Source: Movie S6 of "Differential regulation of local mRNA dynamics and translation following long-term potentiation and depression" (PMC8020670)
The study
The authors use molecular beacons to follow three endogenous mRNAs (Camk2a, β-actin, Psd95) in dendrites of live cultured rat hippocampal neurons, and test how their behaviour relates to translation and synaptic plasticity.

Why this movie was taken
It is the example for the basic description and tracking of mRNA in unstimulated neurons. A dendrite is labelled with an Atto647N beacon against β-actin mRNA; the beacon is quenched until it binds its target, so each punctum reports labelled mRNA (one or more copies). Single panel, one channel; contrast appears inverted, so signal is dark on a light background. Images were acquired in epifluorescence at one per second for up to 20 min; the matching figure uses the first 10 min. No clock or scale bar is visible in the frames supplied; the time span of this file and the spacing of its frames are uncertain, as many frames are duplicates. Camera pixel size was 130 nm, but the movie may have been rescaled.

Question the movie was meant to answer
How do individual β-actin mRNA puncta behave over time along a dendrite, and do they all behave alike?

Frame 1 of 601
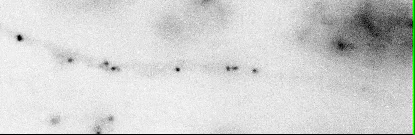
The dendrite keeps β-actin mRNA far from the nucleus, packaged with RNA-binding proteins, so that actin can be made locally near synapses. In other work, such mRNPs ride microtubules on kinesin and dynein, moving in either direction, pausing, or docking; ZBP1 binds the β-actin 3′UTR zipcode and restrains translation until it is released. Here the neuron is unstimulated, so the movie asks how endogenous transcripts behave at rest, and whether all of them behave alike.

At this moment the dendrite holds about eight beacon-labelled puncta, strung along a faint, gently curving shaft. They are spaced unevenly: some sit alone, while two pairs lie close together, perhaps sharing a docking site or passing by chance. The puncta also differ in intensity, the one at one end of the visible shaft being among the strongest, which may reflect different mRNA copy numbers, though beacon occupancy and focus also matter. The solitary punctum in the close-up is compact, with little signal in the shaft around it, so the detected mRNA there is concentrated in a discrete particle. Puncta off the shaft probably belong to other neurites, and the broad, diffuse signal beyond one end is probably out-of-focus cell material. One frame cannot tell docked mRNPs from moving ones.

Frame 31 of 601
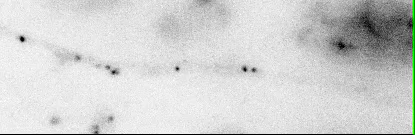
The β-actin mRNPs in this dendrite are not all behaving alike: a few travel along the shaft while others hold their positions. In the pair farther along the shaft, the two particles close up, the trailing one gaining on the leading one, and by the end they are a single, stronger punctum. That punctum has moved toward the broad diffuse cell material and now lies close to its neighbour, which wavered back and forth with little net displacement. The particles may have joined into one larger mRNP, or may only be too close to resolve. Their movement argues against this pair having been stably docked.

Nearer the strong end punctum, another mRNP first slipped back a little, then moved the same way as the pair, weakening as it went, perhaps by leaving focus. Such reversals and gradual advance suggest intermittent motor-driven movement, though diffusion could contribute. The solitary mRNP and the other pair only jitter in place, as if tethered or confined, and the strong end particle shifts only slightly.

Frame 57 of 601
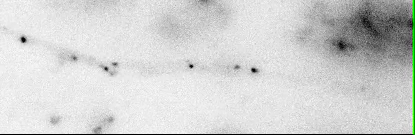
The dendrite now redistributes its β-actin mRNPs locally, with neighbours moving in opposite directions while the strong end particle stays put, which argues against bulk flow or drift. The strong punctum formed earlier elongates and separates. A weaker part slips back along the shaft and settles, while another part advances to the neighbour near the shaft's far end and becomes indistinguishable from it, leaving a stronger punctum there. Either an mRNP cluster divided and exchanged members, or separate particles were briefly too close to resolve. The earlier apparent joining was therefore probably not a lasting fusion.

The solitary mRNP, which had only jittered, advances toward the far end, quickly at first and then stalling. That run and pause suggests motor transport between tethered states, so confinement is a temporary state rather than a fixed identity. In the other pair, one particle moves forward and then partly back, while the stronger appears to move the other way, leaving a faint punctum behind, though crossing makes identities uncertain.

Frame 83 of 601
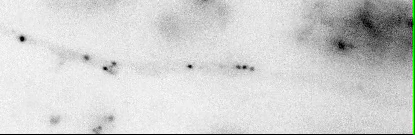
The β-actin mRNPs near the dendrite's far end separate again, so their merged punctum was at least two particles, which supports the earlier doubt about lasting fusion. The stronger one then creeps steadily back along the shaft, as if slowly transported, although biased drift within a confined zone is possible. Its fainter partner instead shifts back and forth, ending close behind it. The weak neighbour first slips back and then advances to meet the stronger one, leaving three resolvable puncta crowded together. Such crowding may reflect a shared docking region, but contact or exchange of mRNA cannot be seen.

Closer to the strong end particle, an mRNP that had been parked for most of the interval makes a short run toward the remaining pair, then slows. This looks like motor engagement followed by a pause. The formerly mobile solitary mRNP makes only a brief excursion and returns, consistent with loose tethering. The pair and strong end particle hardly move, so the resting dendrite contains both states at once.

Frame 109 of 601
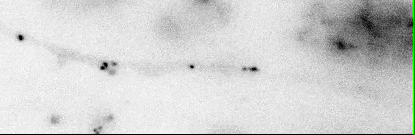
The travelling β-actin mRNP completes its run and joins the pair near the strong end particle, so the dendrite gathers separately mobile mRNPs at one place. It first steps back and forth without net progress, then advances one way and slows on contact, as if a motor engages only after failed starts and then detaches or is held by a docking site; a chance stop is also possible. The pair's stronger member slips back slightly toward it. The two stay distinguishable and finally shift past one another, so this is crowding, not fusion. The arriving mRNP also sharpens and darkens, which is better explained by its return to focus than by gained mRNA, and supports focus as the cause of its earlier weakening.

The far-end trio keeps reshuffling: two members overlap, separate again, then advance unevenly, leaving a strong punctum farther out. The earlier backward creep was therefore temporary, consistent with short reversals or confined diffusion. The solitary and strong end mRNPs barely move, while the pair's weaker member stays put, perhaps anchored beside its mobile neighbours.

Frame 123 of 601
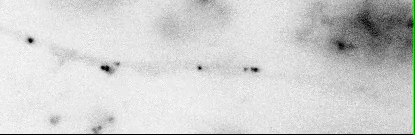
The strong end mRNP, parked until now, starts travelling along the shaft toward the crowded group, so its anchoring was a temporary state too. It advances quickly at first, then slows, stalls and creeps on. It remains compact and strong throughout, suggesting that the whole particle moves without shedding much labelled mRNA. A directed run ending in a near-pause fits motor engagement followed by resistance or partial release, although a short biased diffusive excursion is possible. A strong signal, perhaps meaning several mRNA copies, evidently does not prevent movement.

The solitary mRNP holds still during most of that run, then moves the same way after the end particle has slowed. This staggered timing, with the far-end trio and off-shaft puncta nearly still, argues for independent switching rather than drift or a shared flow. In the crowded group, the two strong mRNPs rearrange until they overlap along the shaft, while a weaker neighbour edges forward, so crowding restricts them without freezing them.

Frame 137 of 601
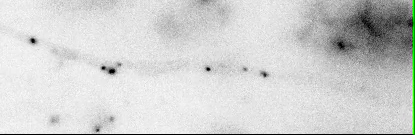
The far-end β-actin mRNPs, nearly still until now, leave their crowded site and move farther along the dendrite, past where they had been reshuffling. For most of the interval the strong punctum and the partner touching it only jostle. Then they set off together, following the neurite's slight bend, while the weak member of the trio stays behind. The moving signal keeps two unequal lobes, so the two mRNPs may share a motor or track, or may be one elongated granule. A sudden, sustained departure favours motor engagement over diffusion.

The solitary mRNP does the opposite: it runs the same way at first, then slows to a creep before the far-end pair departs. These offset timings again suggest local switching between engaged and paused states. In the crowded group, one strong mRNP slides off its overlapping partner and onto the faint, diffuse signal beside it, making a darker, broader punctum by superposition, so the earlier overlap was not fusion. The foremost weak mRNP stays resolved on the shaft's other edge. The strong end particle, after its run, has nearly parked again.

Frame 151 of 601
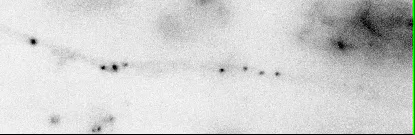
The paired mRNPs at the dendrite's far end part company, so the two-lobed cargo was either two separable particles or a granule that divided. A permanently shared motor is now unlikely. The leader inches ahead, then makes a faster run outward before slowing. Its partner briefly follows, then slips back and ends near its starting point, as if it lost its motor or was recaptured by a tether. The leader fades as they separate, consistent with lost overlap, defocus or divided mRNA content.

The solitary mRNP resumes travelling, over nearly the same distance and with similar fast and slow phases as the leader. This synchrony weakens the earlier case for wholly independent switching. The weak punctum between them stays put, so drift of the whole dendrite is not the cause; a common track or chance remains possible.

In the crowded group, the foremost weak mRNP edges away and the strongest follows slightly, while the rearmost stays fixed. The strong end particle remains parked.

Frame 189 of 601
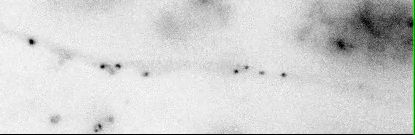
The weak leading mRNP now leaves the crowded group and travels well outward along the dendrite, so the cluster releases cargo as well as collecting it. It creeps at first, then covers most of the distance in two quick bursts, separated by a pause in which it slips back slightly. Such stop-and-go, net one-way progress suggests intermittent motor engagement, although short steps alone cannot exclude biased diffusion. During the second burst it also shifts toward the opposite edge of the shaft, perhaps changing microtubule or approaching a local docking site.

Behind it, the strongest punctum separates into a compact particle that edges forward, then slips back slightly, and a fainter, diffuse signal that stays behind. This supports the earlier reading of superposition, although a granule shedding material would look similar. The rearmost mRNP remains fixed.

The solitary mRNP advances quickly, then creeps toward its stationary neighbour, while the far-end leader inches outward and its former partner slips back before recovering. Their different pacing weakens the earlier hint of synchrony. The strong end mRNP shifts slightly backward and stays parked.

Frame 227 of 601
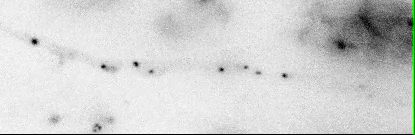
The solitary β-actin mRNP reverses and makes a sustained run back along the dendrite, its longest in that direction so far. It first creeps forward until it almost touches its stationary weak neighbour, hesitates, then leaves quickly and slows. A pause followed by a rapid reversal suggests a switch in the dominant motor, or onto an oppositely oriented microtubule, since dendritic microtubules are known from other work to have mixed polarity (PMC5746200). The near-contact did not capture it.

Meanwhile the strongest mRNP leaves the crowded group, speeding up after a slow start and then slowing as it nears the weak particle that left earlier. It stays compact and keeps to the opposite edge of the shaft, while the diffuse signal remains beside the fixed rearmost mRNP; separate material is now likelier than continued shedding. These simultaneous, opposite runs argue against drift or flow. Toward the far end, the leader inches outward while its former partner first edges outward and then creeps back, and the strong end particle shifts only slightly. Earlier use of "outward" should mean only toward the visible far end, because the soma's side is unknown.

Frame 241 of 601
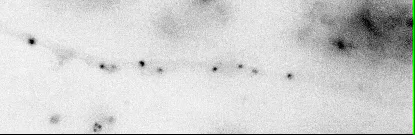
The dendrite now moves β-actin mRNPs toward each other from both sides of the gap between its two groups. The weak mRNP that left the crowded group first resumes a fairly steady advance. The strongest follows after a slight backward wobble, moves fastest mid-interval, then slows. They do not meet, and the gap between them even widens slightly, so they probably move on separate motors rather than as one cargo. The strongest looks slightly lobed, perhaps because it holds more than one mRNP.

From the other side, the solitary mRNP continues its reverse run, faster late. Its long-stationary weak neighbour holds until late, then jumps the same way and stops, so its apparent anchoring was also temporary; brief motor capture or tether release would explain this. The far-end leader advances in small steps while its former partner wavers backward. The strong end particle creeps away from the group, and the rearmost mRNP and its diffuse companion barely move. Such mixed directions cannot come from uniform drift, and suggest locally switching motors.

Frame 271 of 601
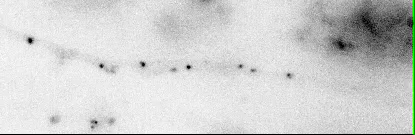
The dendrite brings two β-actin mRNPs together by transporting them in opposite directions, closing most of the space between them. The solitary mRNP supplies more of the approach. It continues its reverse run steadily, speeds up midway, nearly pauses, then makes its fastest move at the end. The weak mRNP hesitates, runs outward, stalls with a slight backslip, then advances again. They remain resolvable and slightly offset across the shaft, so they may be on different microtubules, and contact has not been shown. Their slow phases roughly coincide, perhaps by chance or through a shared local obstacle, but their opposing net movement again argues against flow.

The strongest mRNP, by contrast, has almost stopped soon after its own run and does not follow the weak one. The widening gap strengthens the case for separate motors and suggests it has lost its motor or been tethered. The solitary particle's former neighbour also holds its new place after its jump, as if recaptured. The far-end, rearmost and strong end mRNPs shift little, so active runs coexist with parking.

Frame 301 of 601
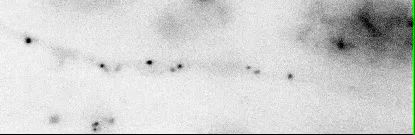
The dendrite restarts its strongest β-actin mRNP toward the close-set pair, so its stop was a pause, not stable docking. It holds for about half the interval, edges forward, then makes its fastest move at the end. Before leaving, its two lobes lie obliquely; during the run they align with the shaft and travel together, as expected if a motor pulls an elongated granule or two joined mRNPs, although two close, unjoined particles remain possible.

Ahead of it, the solitary mRNP continues its reverse approach in uneven, generally slowing steps, while the weak one wavers without net progress. They end closer but still separate and offset across the shaft, so fusion is not shown.

The solitary particle's former neighbour quickly reverses outward to the far-end partner, then stalls and slips back slightly, so its apparent recapture was brief. The rearmost mRNP makes a small excursion and returns, suggesting a loose tether rather than rigid anchoring. The far-end leader stays nearly parked, and the strong end mRNP creeps away.

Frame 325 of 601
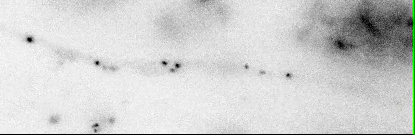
The dendrite now gathers three β-actin mRNPs in a new crowd, as the strongest one finishes its run beside the close-set pair. It hesitates, accelerates through mid-interval, then stalls just short of the solitary particle and edges forward. Its lobes tilt obliquely again yet travel together, strengthening the case for one elongated or joined cargo. The solitary mRNP creeps only slightly toward it and the weak one wavers, so the newcomer does most of the closing. A shared docking site or local obstruction could hold all three, but they remain resolvable.

As that run speeds up, the rearmost mRNP makes a short, quick shift the opposite way and stays there, so its tether probably slipped or was briefly overcome by a motor. Its diffuse companion does not follow, which supports separate material.

Toward the far end, the two fainter mRNPs part again, mainly through a late outward step by the outer one, while the leader slips back slightly. The strong end mRNP creeps away, then jumps back toward the others, still only locally mobile.

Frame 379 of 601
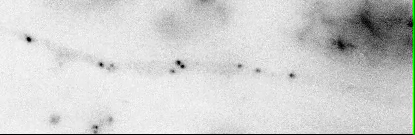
The dendrite carries its strongest β-actin mRNP past the weak particle and up against the solitary one, so their crowd was not a hard roadblock. The strongest creeps forward, pauses, then moves fastest at the end. The weak mRNP only wavers, so it probably remains tethered. The solitary mRNP, nearly parked, edges outward just as the strongest closes in; pushing, a shared track or chance could explain this. The pair stays resolvable, so fusion is not shown. The strongest's lobes look more compact late on, perhaps as the cargo turns or its parts overlap.

The rearmost mRNP reverses its last shift, returning to its diffuse companion before slipping partway back, so that displacement was not lasting and a loose tether fits better. The companion ends as two faint puncta, supporting separate material, probably brought into focus.

Toward the far end, the inner faint mRNP steps back mid-interval and stalls, its partner creeps after it, and the leader inches outward. The strong end mRNP advances briefly, then retreats.

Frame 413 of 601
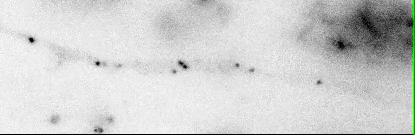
The far-end leader mRNP, almost parked for a long stretch, resumes outward transport and becomes this dendrite's most mobile β-actin particle. It alternates quick moves with a near-pause, then loses speed and by the end has just begun to slip back, having followed the neurite's bend beyond the occupied region. This saltatory, almost one-way run fits repeated motor engagement better than diffusion. It fades somewhat, probably through defocus. The outer faint mRNP behind it holds, then moves back in mid-interval and stalls, so no shared flow carries them.

In the central crowd, the solitary mRNP again edges outward and the strongest follows until they nearly overlap. They then partly separate and stop, still distinguishable. A common docking site or obstruction probably confines them, while the weak particle barely moves.

Near the rearmost mRNP, part of its faint companion moves outward while the rearmost slips slightly backward late on. The companion is therefore independently mobile, not merely newly focused material. The strong end mRNP creeps toward the others.

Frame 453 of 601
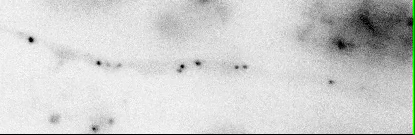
The strongest β-actin mRNP escapes the central crowd, so its site with the solitary particle was a temporary hold rather than a dead end. It stays beside its neighbour for about half the interval, then passes it in one rapid outward run and stalls. The runner keeps its broader, lobed shape and its place on the shaft's edge, which identifies it as the strongest, although an exchange while touching is possible. A sudden exit around a particle that stays put fits motor engagement, probably on another track.

The solitary mRNP slips back slightly as the weak one creeps outward, and these two now touch, so the site exchanges members.

Toward the far end, the outer faint mRNP jumps back beside its stationary partner, then stalls. The leader wavers back and forth before a late outward jump; its earlier one-way run has therefore become bidirectional, as expected from competing motors or loosely confined diffusion. The strong end and rearmost mRNPs stay nearly parked.

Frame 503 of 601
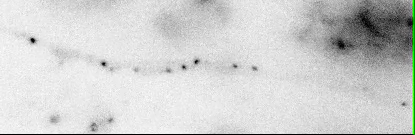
The far-end leader mRNP makes the longest one-way run yet, carrying β-actin mRNA outward until it nearly leaves the field. It moves at a moderate pace, speeds up past mid-interval, then almost stops without a lasting reversal. Such sustained travel favours processive motor transport and weakens the loosely confined diffusion I had allowed for this particle.

In the central crowd, the touching solitary and weak mRNPs separate in opposite directions, so their contact was brief. The solitary one first slips back beside the weak one, jumps outward, then wavers, while the weak one withdraws and then slows, keeping about the same peak signal, so separating costs it no clear mRNA content. The strongest mRNP stays parked, but its lobes turn relative to the shaft, as if an elongated cargo pivots on a tether.

The mobile companion of the rearmost mRNP moves outward in two bursts with a pause between, then slips back slightly; the rearmost itself makes one early outward step and holds. The outer faint mRNP leaves its partner only in a late outward jump. These staggered starts suggest local switching between transport and tethering.

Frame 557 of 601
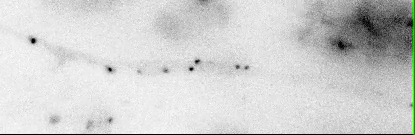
The rearmost β-actin mRNP, which had mostly wobbled around one spot, makes its largest shift so far, so even the dendrite's most persistent anchor can yield. It barely moves at first, jumps quickly outward and across the shaft onto its faint close companion, then slips back slightly and parks. The companion briefly shows behind it before becoming indistinguishable, leaving a broader punctum. A motor-driven step ending at a new tether is likely; overlap explains the shape without requiring fusion.

In the central crowd, the solitary mRNP wavers, then runs outward past mid-interval and stalls beside the parked strongest one. They stay on opposite edges of the shaft, so perhaps they occupy separate tracks near the same docking region.

Toward the far end, the outer faint mRNP steps outward, then reverses and travels back, while its partner creeps to meet it; they nearly touch. The leader stays parked until a late outward jump to the field's edge. These opposed, staggered moves again suggest local switching between transport and tethering.

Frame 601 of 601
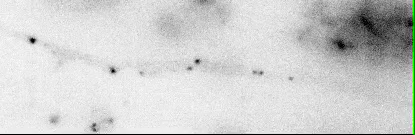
The solitary β-actin mRNP restarts and passes the strongest one, so its stall there was another temporary hold. It accelerates to mid-interval, then slows and dims behind the far-end pair, while the strongest stays parked on the opposite edge of the shaft. This sustained, one-way run fits motor transport. The weak mRNP follows, moves fastest near mid-interval and stalls close to the place just vacated. Repeated stopping here supports a local docking site or obstruction, though chance remains possible.

Ahead, the outer faint mRNP steps outward, then creeps. The inner one, nearly parked for most of the interval, holds until the solitary mRNP has come up close behind, then accelerates. It probably runs straight past the outer particle and on along the neurite: the emerging mRNP continues its speed and faintness, while a particle as strong as the outer one stays in place. The solitary mRNP then closes on the outer one, leaving two together. An exchange of identities during the brief overlap cannot be excluded. So a run can start suddenly after long parking, and a parked neighbour need not block the track.

The leader has disappeared at the field's edge, the rearmost mRNP creeps outward and the strong end one holds. The resting dendrite therefore still contains both states: its β-actin mRNPs do not behave alike, and most have switched between pausing and running, probably by changing motor engagement and tethering. Translation is not reported here.

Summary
The dendrite packages β-actin mRNA into mRNPs that alternate between parking and travel along the shaft. Motors and tethers are the probable agents, but neither is labelled. If frames are seconds, the movie lasts about 10 min, though duplicate frames make this uncertain.

In frames 1–109, about eight puncta mostly jittered, crowded and separated, with a few short runs. By frame 123 the strong end mRNP had made its one substantial run; afterward it stayed locally confined. By 151 the far-end pair had moved outward and split. By 241 the crowded group had released a weak mRNP and then its strongest, while the solitary mRNP reversed to run toward them. These met by about 325–379, stayed resolvable, then parted: the strongest left by 453, and the solitary mRNP passed it by 601. The far-end leader stayed nearly parked around 241–379, ran outward by 503 and had left the field by 601. In the last frames the inner faint mRNP probably ran past its outer partner. Opposed, staggered moves, while the surrounding cell material stays fixed, argue against drift or bulk flow.

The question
No, the β-actin puncta do not all behave alike. Some run long distances, some reverse, and others mostly wobble in place; individual puncta also change state. The solitary mRNP ran outward (about 115–189), backward (213–271), then outward again (557–601). The strongest mRNP alternated runs and stops (189–453), then stayed parked, while the strong end mRNP moved substantially once (by 123) and then stayed local. The leader's last run was nearly ballistic, whereas the strong end particle's motion could not be told from a random walk.

The movie answers the descriptive question clearly for this dendrite, but the mechanism only partly. Crossings hide some identities, defocus affects intensity, and motors, tethers and translation are not reported. The authors' GFP-beacon control neurons also hold spots, nearly all static, so a still punctum alone is weaker evidence of mRNA than a moving one; every tracked punctum on this shaft moved at some time. One dendrite cannot give population fractions.

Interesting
1. Different mRNPs seem to reuse stopping places. The solitary mRNP's starting place is close to where it later met the strongest (325–379); the outer faint one parked (433–493) where the far-end trio's weak member had been parked (109–237); and the weak one stopped at 601 close to where the solitary one had stalled. These could be docking sites or obstructions, but with eight puncta on a short shaft chance overlap is likely too. Confidence is moderate to low; map pauses against randomized tracks and label synapses, ribosomes and microtubules.

2. The longest net displacements favour the visible far end, despite reversals. This could mean biased motor engagement toward or away from the soma, whose side is unknown. In stimulated mouse hippocampal dendrites, β-actin mRNPs ran equally often in both directions, at about 1 µm/s (PMC10946522). If frames are seconds and the camera pixel size is preserved, the leader's fastest stretch here is only about 0.3 µm/s and most runs are slower, so the motor reading needs a test. Confidence in the bias is moderate here and low in general; identify the soma, track many dendrites, and inhibit kinesin or dynein.

3. The strongest punctum's lobes travelled together and pivoted while parked (301–503). It may be a multi-mRNA granule, or joined mRNPs on one tether. No clear lasting fusion occurred among the resolved mRNPs; the rearmost one and its companion became one broader spot, without a gain in signal. Confidence is low because the lobes are barely resolved; use two-colour beacons, super-resolution tracking and single-molecule FISH to count copies.

